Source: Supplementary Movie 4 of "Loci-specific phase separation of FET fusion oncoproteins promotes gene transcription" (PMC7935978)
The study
The authors use purified proteins and DNA curtains (rows of single Lambda DNA molecules, each tethered at one end to a lipid bilayer at a barrier, stretched by buffer flow and imaged by TIRF microscopy) to test how FET fusion proteins behave on DNA and whether this is linked to transcription. There are no cells.

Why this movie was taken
FUS-Gal4 is a model fusion protein. Unlabelled FUS-Gal4 was first incubated with DNA carrying 7 Gal4 binding sites; 1 μM mCherry-tagged Pol II CTD fragment (CTDN26-mCherry) was then added for 10 min before filming. Top: 488-nm channel, green, YOYO-1-stained DNA. Bottom: magenta, mCherry channel; the description says 561-nm laser only, although the printed label in the frames supplied reads 488 nm in both panels. The top panel is black in the last frame. In this assay, when flow stops, DNA and anything bound to it recoil to the barrier, while signal stuck to the surface stays put; whether flow changes here is not stated. Frame interval and scale are not given.

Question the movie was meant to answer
Does the Pol II CTD associate with the FUS-Gal4-treated DNA, and if so, where relative to the green signal?

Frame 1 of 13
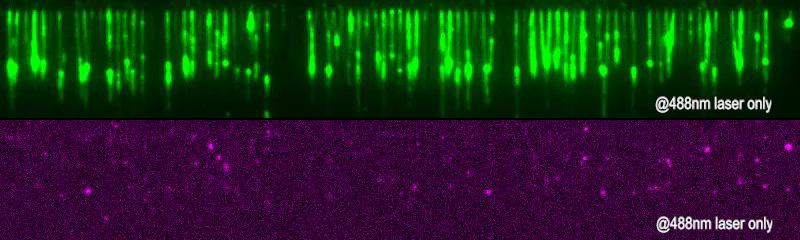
This is a reconstituted gene-activation module without cells: Lambda DNA carrying seven Gal4 sites, FUS-Gal4, and a tagged piece of the Pol II tail. The Gal4 domain docks on its sites, and the FUS low-complexity domain makes weak, multivalent contacts. In other work such domains drive condensation, and FUS binds the Pol II CTD [PMC8284321]. The experiment asks whether DNA-bound FUS-Gal4 gathers the CTD, as it might gather polymerase at a target gene.

The DNA is now extended, so flow is presumably on: YOYO-1 shows strands lined up from a common edge, the likely barrier. Many strands carry dense YOYO-1 clumps, often at a similar distance from that edge, with faint DNA continuing beyond some of them. In a companion movie, strands with no fusion protein signal yet are far more evenly bright, so FUS-Gal4 probably bridges and compacts the DNA here, perhaps around the Gal4 array. The protein is unlabelled, however, and entangled neighbouring strands could look similar.

The mCherry channel shows scattered puncta. About two-thirds of those clear of the barrier sit on a YOYO-1 clump, against about a tenth expected by chance, which fits CTD gathered where the DNA is compacted. Many dense clumps still have no obvious partner. The printed 488-nm label is probably a slip, because the companion EWS-FLI1 movie also carries a laser label that disagrees with its description; if it were right, YOYO-1 could bleed through. One still frame also cannot separate DNA-bound CTD from CTD stuck to the surface.

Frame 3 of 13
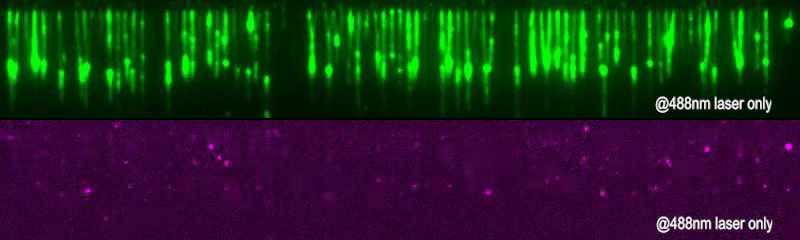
The DNA-protein assembly holds steady over this interval. The strands stay extended, so the flow presumably continues, and the YOYO-1 clumps keep their positions without visibly merging, sliding or loosening. Whatever compacts the DNA there, probably FUS-Gal4 bridging, withstands this drag for at least three frames. Ten minutes after the CTD was added, the system may be near steady state, although molecules could still exchange unseen.

The main mCherry puncta also persist in place, so they are not freely drifting CTD. Their dimming and partial recovery is no larger than frame-to-frame image noise and does not show unbinding and rebinding. Persistence alone cannot establish DNA binding, because surface-stuck protein would also stay put. One faint spot beyond the dense DNA ends has no clear YOYO-1 partner and is a candidate for surface sticking. The brightest matches an isolated YOYO-1 blob with no visible strand, where an adsorbed aggregate or bleed-through is equally plausible. CTD recruitment therefore remains unresolved.

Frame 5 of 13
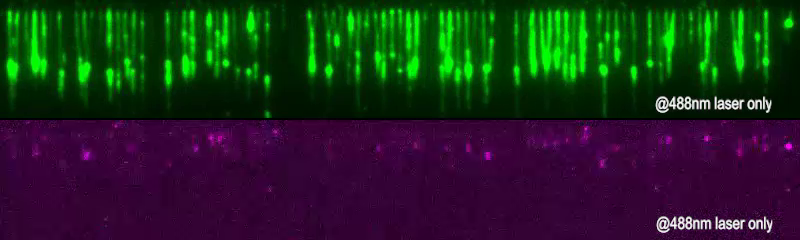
The DNA appears to be recoiling, carrying CTD with it. Between frames 4 and 5, many mCherry puncta jump toward the barrier along their strand axes, and those farthest out travel farthest, while nearer ones move less. That pattern fits tethered, elastic DNA losing tension, probably because flow slowed or stopped, and drifting or surface-stuck protein would not behave this way. Some puncta are stretched along the strand axis, so retraction may still be under way. These puncta are therefore very likely DNA-bound, probably through FUS-Gal4, although without a no-FUS-Gal4 comparison the link is inferred.

The brightest punctum, on the isolated YOYO-1 blob, stays put, as does the faint spot beyond the dense DNA ends, supporting surface sticking for both.

YOYO-1 still shows extended strands, so the two panels probably do not show the same moment, and exact colocalization cannot be judged here. Bleed-through from recoiling DNA is not fully excluded, but many intense YOYO-1 clumps had no strong mCherry partner.

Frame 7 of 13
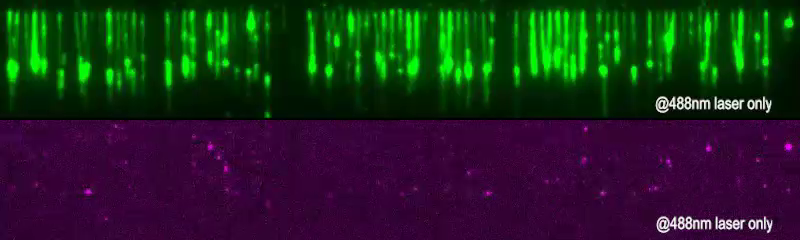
The DNA recoils further and then stretches out again, and the CTD rides with it both ways. The mCherry signal first gathers near the barrier, bright puncta within a diffuse glow, confirming that retraction was still under way, and by now the puncta have spread back out along their strand axes. Flow probably stopped and resumed: the tethered DNA coiled up elastically, then drag pulled it straight. All the brighter mobile puncta return almost exactly to their former places, so CTD-bearing assemblies stay on the DNA at fixed sites through slack and re-stretching, although exchange of individual molecules would be invisible.

More than half of the re-extended puncta sit on YOYO-1 clumps, about five times the chance level, consistent with CTD sitting on DNA-FUS-Gal4 assemblies, while many clumps still lack a clear partner. The diffuse glow suggests that dimmer CTD also rides along the strands, too spread out to stand out when the DNA is extended, although DNA bleed-through could add to it. The brightest punctum and a few faint spots never moved, as expected for surface-stuck protein.

The YOYO-1 strands stayed extended throughout, so that panel is not simultaneous and serves only as a positional reference. FUS-Gal4 dependence remains inferred.

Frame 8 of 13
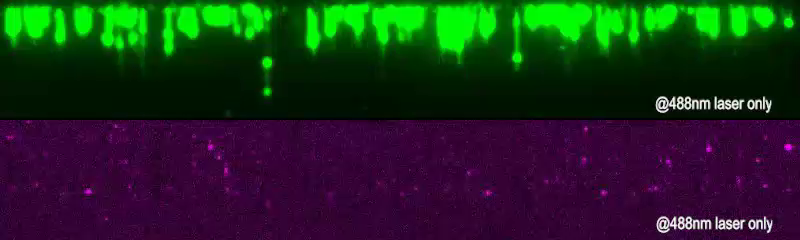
The DNA itself now recoils: within one frame interval, YOYO-1 strands and their clumps collapse into bright masses at the barrier. This is the spring-like retraction expected when single-tethered DNA loses tension, probably because flow stopped. Most of the DNA, including the compacted clumps, is therefore held mainly at its tether, not stuck along the surface. The retracted masses are too crowded to show whether clumps fused.

A few strands retract only partway and still carry round clumps at their outer ends. They may be lagging or snagged. The isolated YOYO-1 blob under the brightest mCherry punctum does not move, strengthening the case for surface sticking there.

The re-extended CTD puncta hold their places while the DNA collapses, which does not mean that CTD has detached. The CTD puncta made the same movement earlier, so the two channels were most likely recorded during separate flow pauses. Their shared direction of recoil supports CTD riding on DNA, but colocalization during retraction remains untested.

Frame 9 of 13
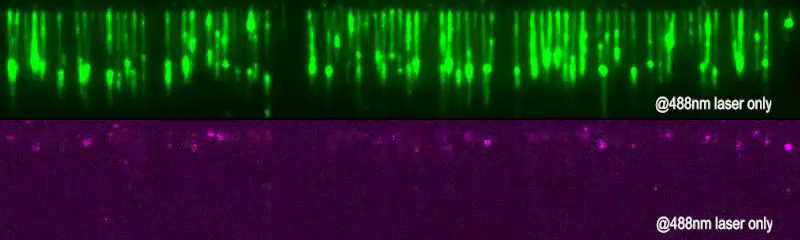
The DNA springs back to its stretched form, presumably because flow resumed. YOYO-1 strands extend from the barrier again, and the clumps reappear almost exactly at their former distances, so the compacted state survived slack and re-tensioning without obvious wholesale fusion or unravelling. The clumps that retracted only partway also move outward, so they were not firmly snagged.

CTD meanwhile makes a second recoil. Most mCherry puncta gather near the barrier, some sharp and others diffuse, while the brightest punctum and a few faint spots again stay fixed, as surface-stuck protein would. One strand is especially telling: where a YOYO-1 strand retracted only partway, faint CTD puncta on the same line now also stop partway, one of them where that strand's inner YOYO-1 clump had stopped. This individual match between the two recoils strengthens the case that CTD rides on the DNA. The other clear laggard, with a dense clump, shows no CTD punctum at all.

Before recoiling, more than half of the puncta sat where extended YOYO-1 clumps now lie, consistent with CTD at probable FUS-Gal4-DNA assemblies. Opposite motion in the two panels argues against bleed-through from simultaneous DNA images, but not from DNA recoiling during a separate exposure. FUS-Gal4 dependence remains untested here.

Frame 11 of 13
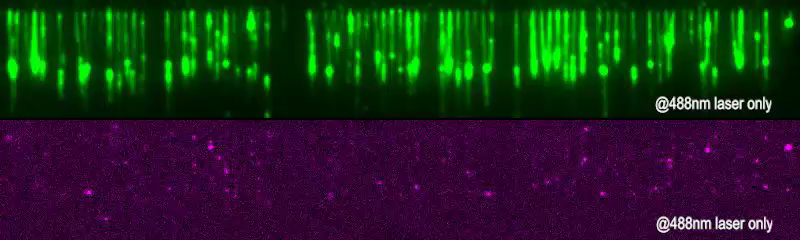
The CTD completes a second cycle of recoil and re-extension on the DNA. Its mCherry puncta first stay bunched near the barrier, some creeping slightly closer, as slack DNA would. Most then spread back out along the strand axes, presumably because flow resumed and drag straightened the tethers.

The brighter ones nearly all return to positions they held before, and more than half of the puncta lie on clumps of the extended YOYO-1 strands, which did not move visibly. Surviving repeated slack suggests stable assemblies, most likely FUS-Gal4-DNA clusters, although individual CTD molecules may exchange. Nearly half of the puncta clear of the barrier lie in a similar far band, which might reflect the shared Gal4 array. Others sit nearer, so compaction or binding elsewhere on the DNA is also possible.

Some of the densest clumps still show no CTD punctum, and punctum brightness follows YOYO-1 only weakly. That argues against bleed-through as the source of the puncta and suggests uneven recruitment. A dimmer mCherry haze along the strands does follow the amount of DNA. It may be thinly spread CTD, perhaps on FUS-Gal4 away from its sites, but here bleed-through remains possible. The brightest punctum and a few fainter ones remain fixed, as surface-stuck protein would.

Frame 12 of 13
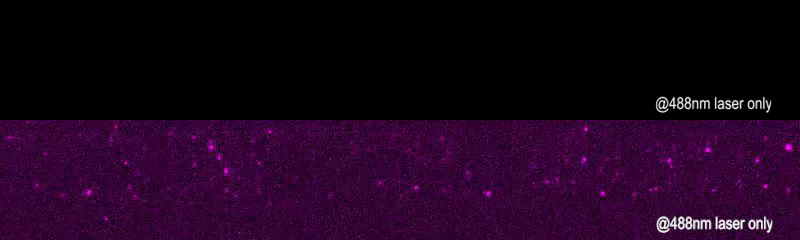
The CTD-DNA assemblies stay stretched and intact. The mCherry puncta hold the positions they regained after the second recoil, including the short row stepping outward from the barrier and the set at a similar far distance. Their brightness and sharpness do not measurably change, so nothing here shows CTD being gained or lost.

The DNA has not been lost. The YOYO-1 panel goes completely black, without even background, so its recording most likely ended; bleaching or breakage would leave some glow. Because the panels appear to be separate recordings, persistent mCherry signal here does not itself rule out bleed-through.

Overall, two recoil cycles strongly support CTD riding on tethered DNA, more often than not where YOYO-1 clumps lie, with a minority stuck to the surface. Recruitment by FUS-Gal4, probably through FUS-CTD multivalent contacts, fits this, but needs a control without FUS-Gal4. Transcription is not tested here.

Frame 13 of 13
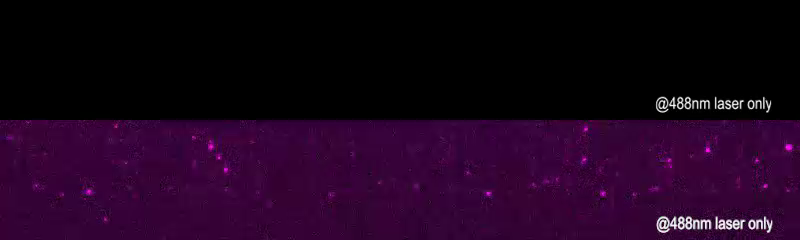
The CTD-DNA assemblies do not visibly change over this last interval. The brighter mCherry puncta keep their positions, including the row stepping outward from the barrier and those at a similar far distance, so the tethers probably remain under steady flow with CTD still attached. Several fainter puncta weaken or disappear, but the background grain smooths out at the same time, as compression would cause, so their loss is not evidence of CTD unbinding.

Stillness alone cannot distinguish DNA-bound from surface-stuck CTD; the earlier recoil cycles make that distinction. The movie therefore supports CTD association with the FUS-Gal4-treated DNA, often on YOYO-1 clumps but not on all of them. It does not show whether FUS-Gal4 is required, whether the assemblies are liquid-like, or how quickly CTD exchanges.

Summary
In this cell-free system, FUS-Gal4 should dock on Gal4 sites through its Gal4 domain, leaving its FUS domain free to make weak, multivalent contacts with other FUS domains and the Pol II CTD. Flow stretches the tethered DNA, so stopping it reveals what rides on the strands. Times are frame numbers because no interval is given.

In frames 1–4, extended DNA carries dense YOYO-1 clumps, probably compacted by FUS-Gal4, and CTD puncta hold their places. From frame 5, most CTD puncta recoil toward the barrier, re-extending by frame 7. The DNA recoils in frame 8 and is stretched again by frame 9, as CTD recoils a second time; CTD re-extends by frame 11. The channels move out of step, so they were probably recorded during separate flow pauses. A few puncta never move, as expected of surface-stuck protein. In frames 12–13 the CTD assemblies stay extended; the YOYO-1 recording has apparently ended.

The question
The movie largely answers whether and where, but not why. CTD association with the treated DNA is well supported: about 36 of 52 steady mCherry puncta recoil and re-extend twice along the strand axes (frames 5–7 and 9–11), as cargo on tethered DNA would. Of the rest, most sit so near the barrier that recoil would be hard to see, and a few farther out look surface-stuck. One strand that retracts only partway does so in both channels (frames 8 and 9). As for where, two-thirds of the mobile puncta sit on a YOYO-1 clump when extended, against about a tenth by chance. These matches are positional, because the channels appear not to be simultaneous. The printed 488-nm label is probably an error, and punctum brightness follows DNA brightness only weakly, so bleed-through is an unlikely source of the puncta. Dependence on FUS-Gal4 needs a control without it.

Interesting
1. CTD loads unevenly: about 40% of YOYO-1 clumps carry a clear CTD punctum, and about half of the brightest do not. A dim mCherry haze follows the DNA even so (frames 1–4, 7–12), and gathers at the barrier during recoil (frames 6, 9–10). FUS-Gal4 content or CTD access may differ between clumps, or bright recruitment may need a threshold; the haze may be thinly spread CTD or bleed-through. The mismatch is fairly certain, its cause is not. Labelled FUS-Gal4 and a CTD titration, imaged simultaneously, plus DNA without mCherry, would test this.

2. DNA clumps and CTD puncta return almost exactly to their former places after recoil (frames 7, 9, 11), without obvious wholesale fusion or unravelling. Bridging may be strong, or the contact too brief for fusion. I am confident of their survival, but crowding hides their behaviour while slack. Longer pauses, FRAP and FUS mutants that weaken self-association would distinguish these.

3. Clumps and CTD often lie in a similar far band, but others sit nearer the barrier (frames 1, 11). This may reflect nucleation at the Gal4 array plus compaction elsewhere, or clumps shared between neighbouring strands, as the paper's Movie 3 shows for two DNAs. My confidence is low. Moving or deleting the array and using sparser DNA would tell.

